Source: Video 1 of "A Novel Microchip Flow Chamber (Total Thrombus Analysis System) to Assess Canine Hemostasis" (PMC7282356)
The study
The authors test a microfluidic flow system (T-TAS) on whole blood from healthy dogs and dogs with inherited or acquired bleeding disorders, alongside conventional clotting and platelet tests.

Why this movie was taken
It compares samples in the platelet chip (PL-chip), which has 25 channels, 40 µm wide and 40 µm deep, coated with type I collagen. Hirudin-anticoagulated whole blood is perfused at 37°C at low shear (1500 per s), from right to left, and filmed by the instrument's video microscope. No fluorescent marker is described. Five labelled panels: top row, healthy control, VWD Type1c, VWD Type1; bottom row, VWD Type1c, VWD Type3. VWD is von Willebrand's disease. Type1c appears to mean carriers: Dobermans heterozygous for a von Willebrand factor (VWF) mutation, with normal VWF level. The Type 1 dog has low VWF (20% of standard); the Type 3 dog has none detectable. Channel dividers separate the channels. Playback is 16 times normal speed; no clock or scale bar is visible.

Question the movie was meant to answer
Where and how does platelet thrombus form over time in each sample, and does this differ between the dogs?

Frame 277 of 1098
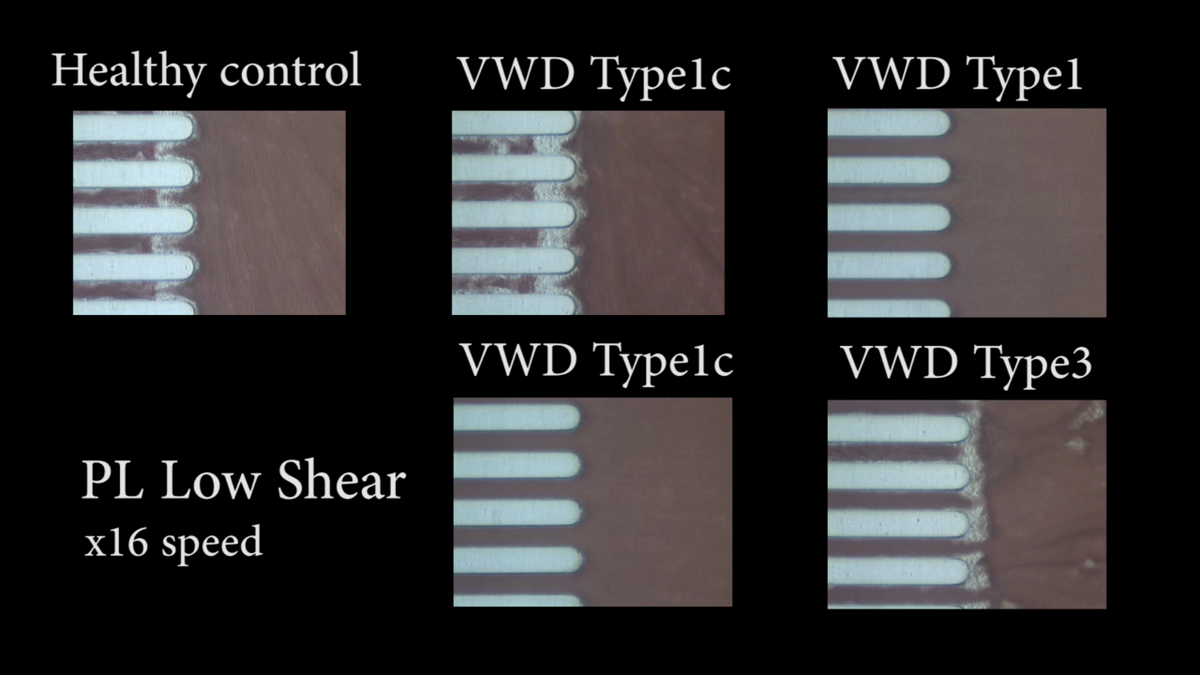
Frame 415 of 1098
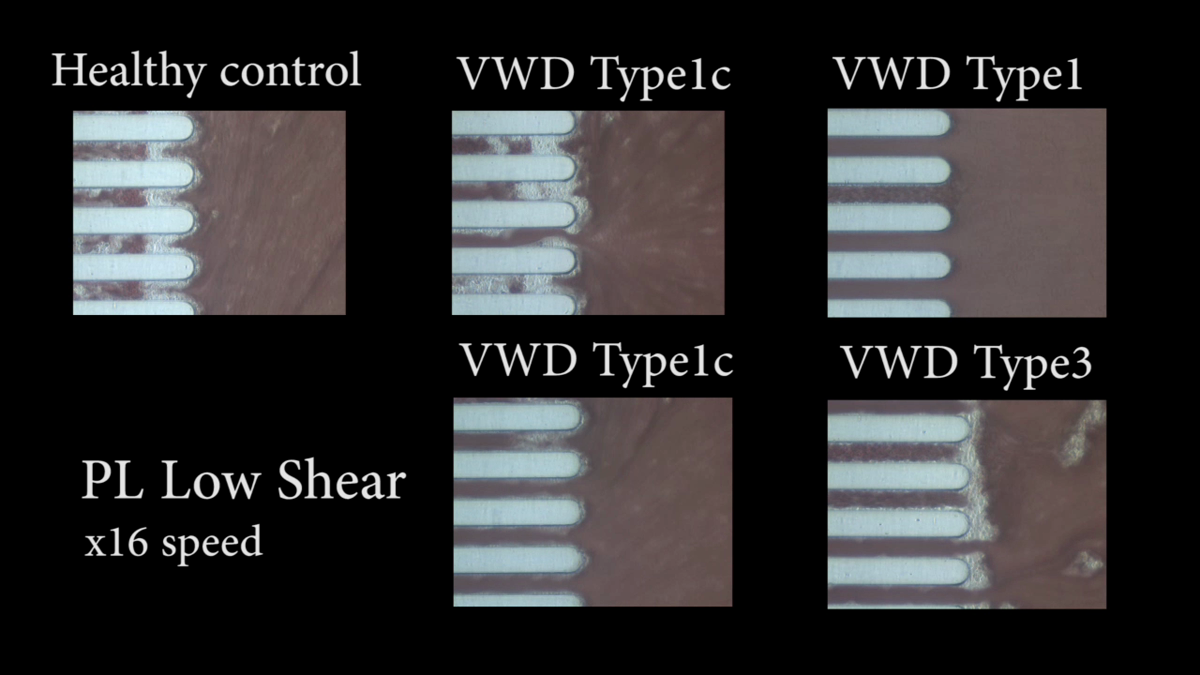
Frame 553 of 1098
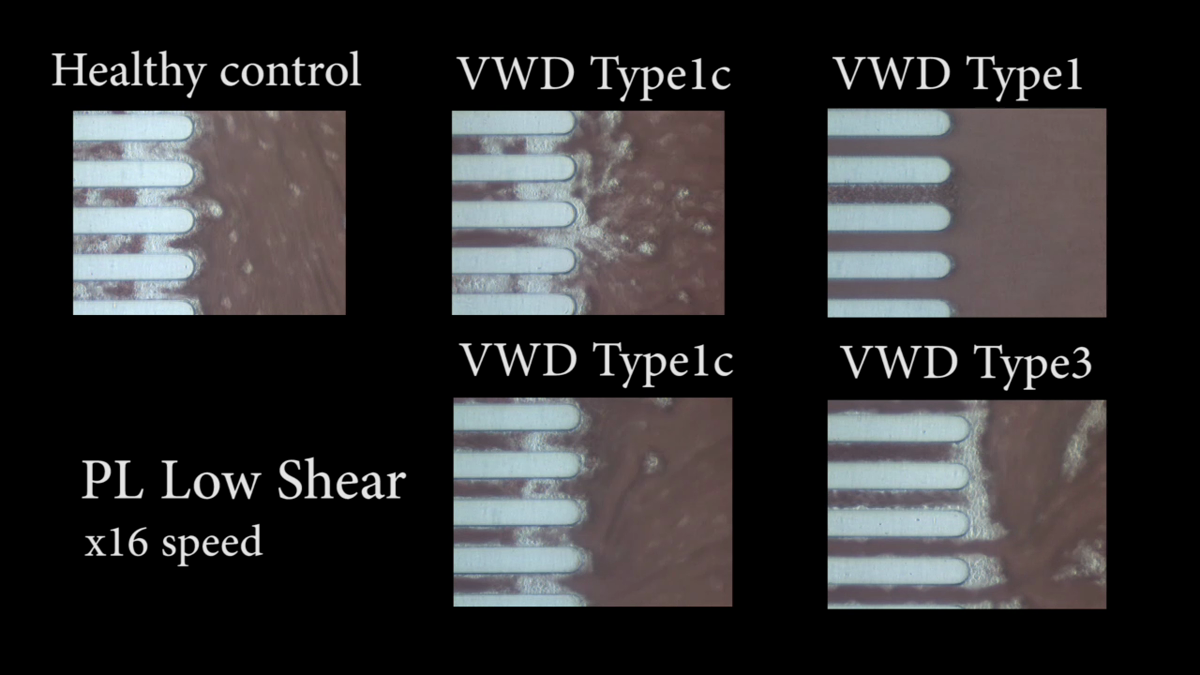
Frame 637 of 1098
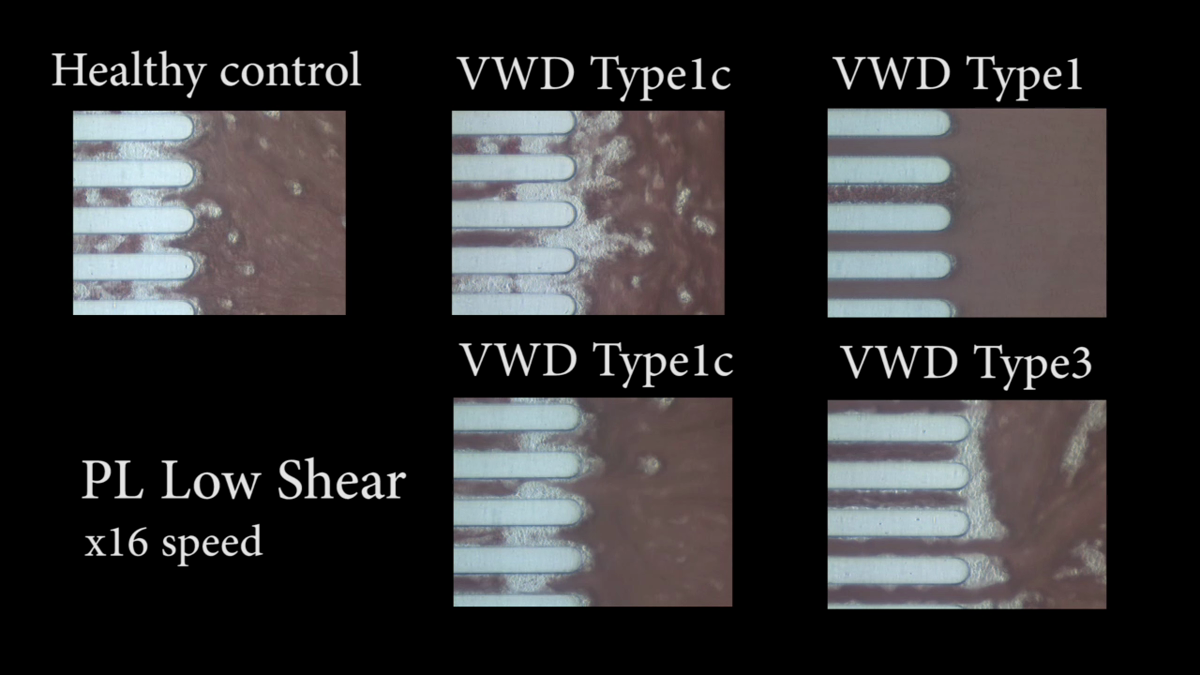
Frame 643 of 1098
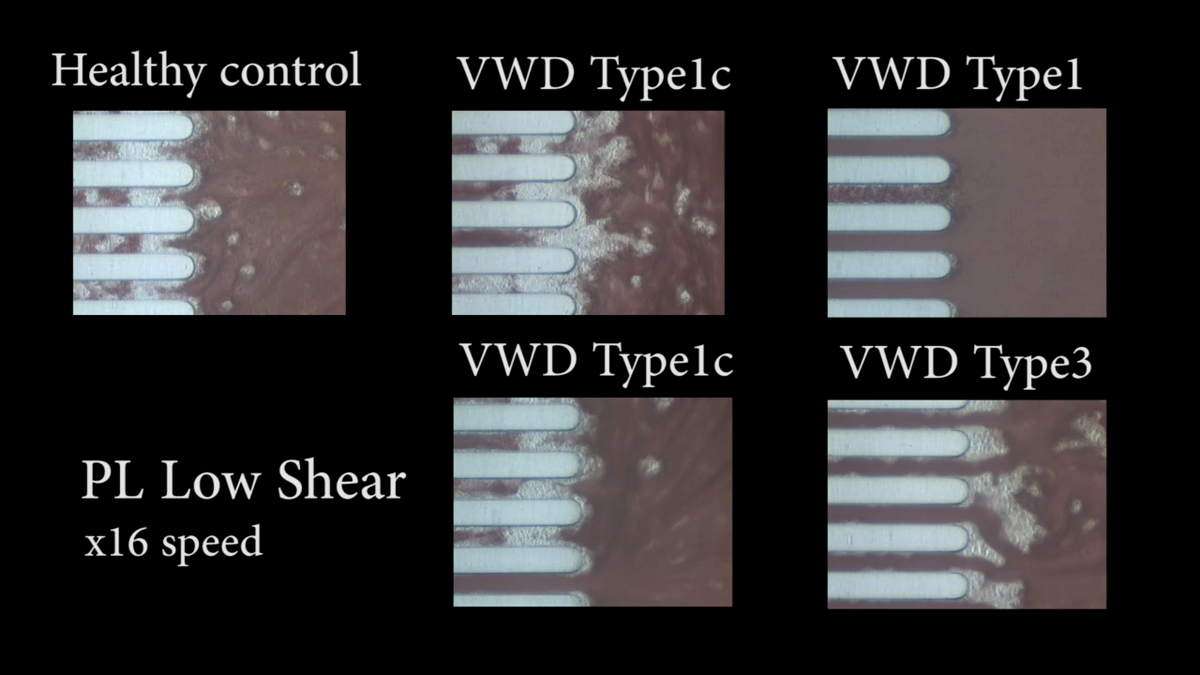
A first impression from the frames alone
One lane fails, rebuilds and fails again, regrowing from opposite walls before it is sealed from outside. Seen: the plug disappears near frame 381. A mound on one wall is present at frames 407-415 and gone by 439. A mass from the opposite wall narrows the mouth at 470 and is gone by 501. A fan outside the mouth then bridges it by 532-553 and holds. Inference: this resembles a relaxation cycle in which narrowing raises shear and drag until the attachment breaks. It ends only when growth moves to a site supported by several dividers. The reversal of wall could mean that the torn site lost its adhesive surface or platelet layer, or could be chance. Hirudin may weaken anchorage by limiting fibrin.

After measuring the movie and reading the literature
Blood plugs slip, blow out and regrow
In a dog-blood clotting chip, one channel's platelet plug blew out three times, regrowing each time from the side that kept a scrap, before a plug at the mouth held; the timing of the blow-outs fits a pressure that builds up and is released.

The tests that would settle cause could not be run: no synchronised pressure log, tracer or label was available. What follows is timing and motion.

A plug that seals one of 25 parallel channels must hold the pressure behind it, and all channels share one supply. The first reader saw a lane in a VWF-mutation carrier fail and rebuild. The pixels confirm it: three losses, between frames 381-383, 435-437 and 477-479, each within one sampling step. Two details change. Both walls carried mounds before the second loss, and the final seal joined an outside fan with an inner-wall mound. Other panels show no comparable jump, so a splice is unlikely.

Before the first loss the plug slid about 18 pixels, paused, and sped up. The three neighbouring plugs moved back upstream after all three losses (9 of 9 lane-events, about a pixel or less). A stricter test passes at 2 of 3 losses. In Video 2, return is seen in only 5 of 9 lane-events, although average slowing or return exceeds every control time at 3 of 3 losses. I therefore claim slowing or return, not uniform recoil.

The strongest support comes from the source paper. Fig. 4A plots sawtooth pressure. Jerks in plug motion match the trace of the right sample in 2 of 2 expected pairings (13 of 16 events for the upper carrier panel, 11 of 13 for the healthy panel, within 0.08 min), with almost the same fitted offset; 4 of 4 other pairings fail. The second carrier panel is among those failures, which is expected only if the trace is from the other carrier. The three losses fall on three peaks. Peaks were read by eye, and 30 frames per second is assumed. This supports build-up and release, but pressure and closure drive each other.

A scrap survived on the lower, upper, then lower wall, and that wall led regrowth in 3 of 3 cycles. The last scrap is only 5 pixels, and chance gives 1 in 8. A bared wall later regrew, so lost adhesiveness is not needed. The plug seems to have survived a peak near 35 kPa and failed near 25 kPa; one plug, eye-read values, so slip damage is only a suggestion.

Repeated loss occurs in one Video 2 carrier lane, and a healthy lane also clears. No group difference is claimed.

Clot breakage with pressure drop is known (PMC11106319). The source plots the sawtooth but, in the passages read, does not link it to lanes. New here are the lane-by-lane cycle, neighbour motion and, tentatively, regrowth from the remnant.

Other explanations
1. External pump disturbance: about 5-10%. Against: the timing differs between panels and tracks each sample's own pressure trace. Not excluded: no instrument log.
2. Splice, focus or display jump: about 1%; changes are local.
3. Torn wall lost its adhesive surface or platelet layer: about 10%. Against: the lower wall, bare at 437, carried 169 px by 471 and 295 px by 501. No label for collagen or residual platelets, so not directly tested.
4. Wall choice by chance: a run of three has probability 1/8; cannot be excluded.
5. Shear in a narrowed lumen rather than pressure on a closed plug: plausible for losses 2 and 3, when streaks still converge on the mouth; less so for loss 1, where the lane looked shut.
6. Weak anchorage because hirudin limits fibrin: untestable here; every PL-chip sample had hirudin.
7. Carrier-specific VWF effect: not supported; a healthy lane also clears (Video 2, 737) and the healthy trace is also sawtooth. Too few dogs for any group claim.

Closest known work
Nearest opened: PMC11106319 (passages). Same: platelet-aggregation clots raise upstream pressure, break abruptly, and pressure drops. Differs: one stenosis; no parallel lanes or repeated loss and regrowth in the passages read. Left as new: lane-by-lane view of the cycle, motion of neighbouring plugs, and the side on which regrowth starts.
PMC3880267 (passages): detachment scored as resumed flow after occlusion; no regrowth side in the passages read.
PMC7282356 (source, opened): plots the sawtooth, does not link it to lanes in the passages read.
PMC11885686 and PMC7602342 (T-TAS, opened by keyword): no lane loss found.
Not opened: PMC3418805 (embolism on collagen; unavailable) and PMC12520524 (fibrin creep and fatigue; listing only). Either may narrow the novelty.

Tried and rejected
Went against the reading: neighbour return in Video 2 only 5 of 9 lane-events; strict down-then-back test passes at 3 of 6 losses overall; lane 4 at 437 unremarkable and divider control not perfectly still; lower Type1c control drifted 2-4 px, with plug NCC down to 0.54, so its 6 of 6 is soft; second carrier panel does not match the carrier trace (two carriers were enrolled, so not decisive); T3 gave one event, too few to test.
Rejected: Type 1 frame 831 'losses', all four lanes at once and no plug before, taken as a brightness change; Type 3 frame 641, a whole-panel jump (difference 43.8). Repeatable failure width: projected gap was 0 before all three losses, so widths could not be ranked. Purely external seal: not supported. Loss of adhesion as the needed cause of wall reversal: not needed.
Not run: raw pressure log, tracer velocity, labels, full-rate video, remnant side across many lanes.

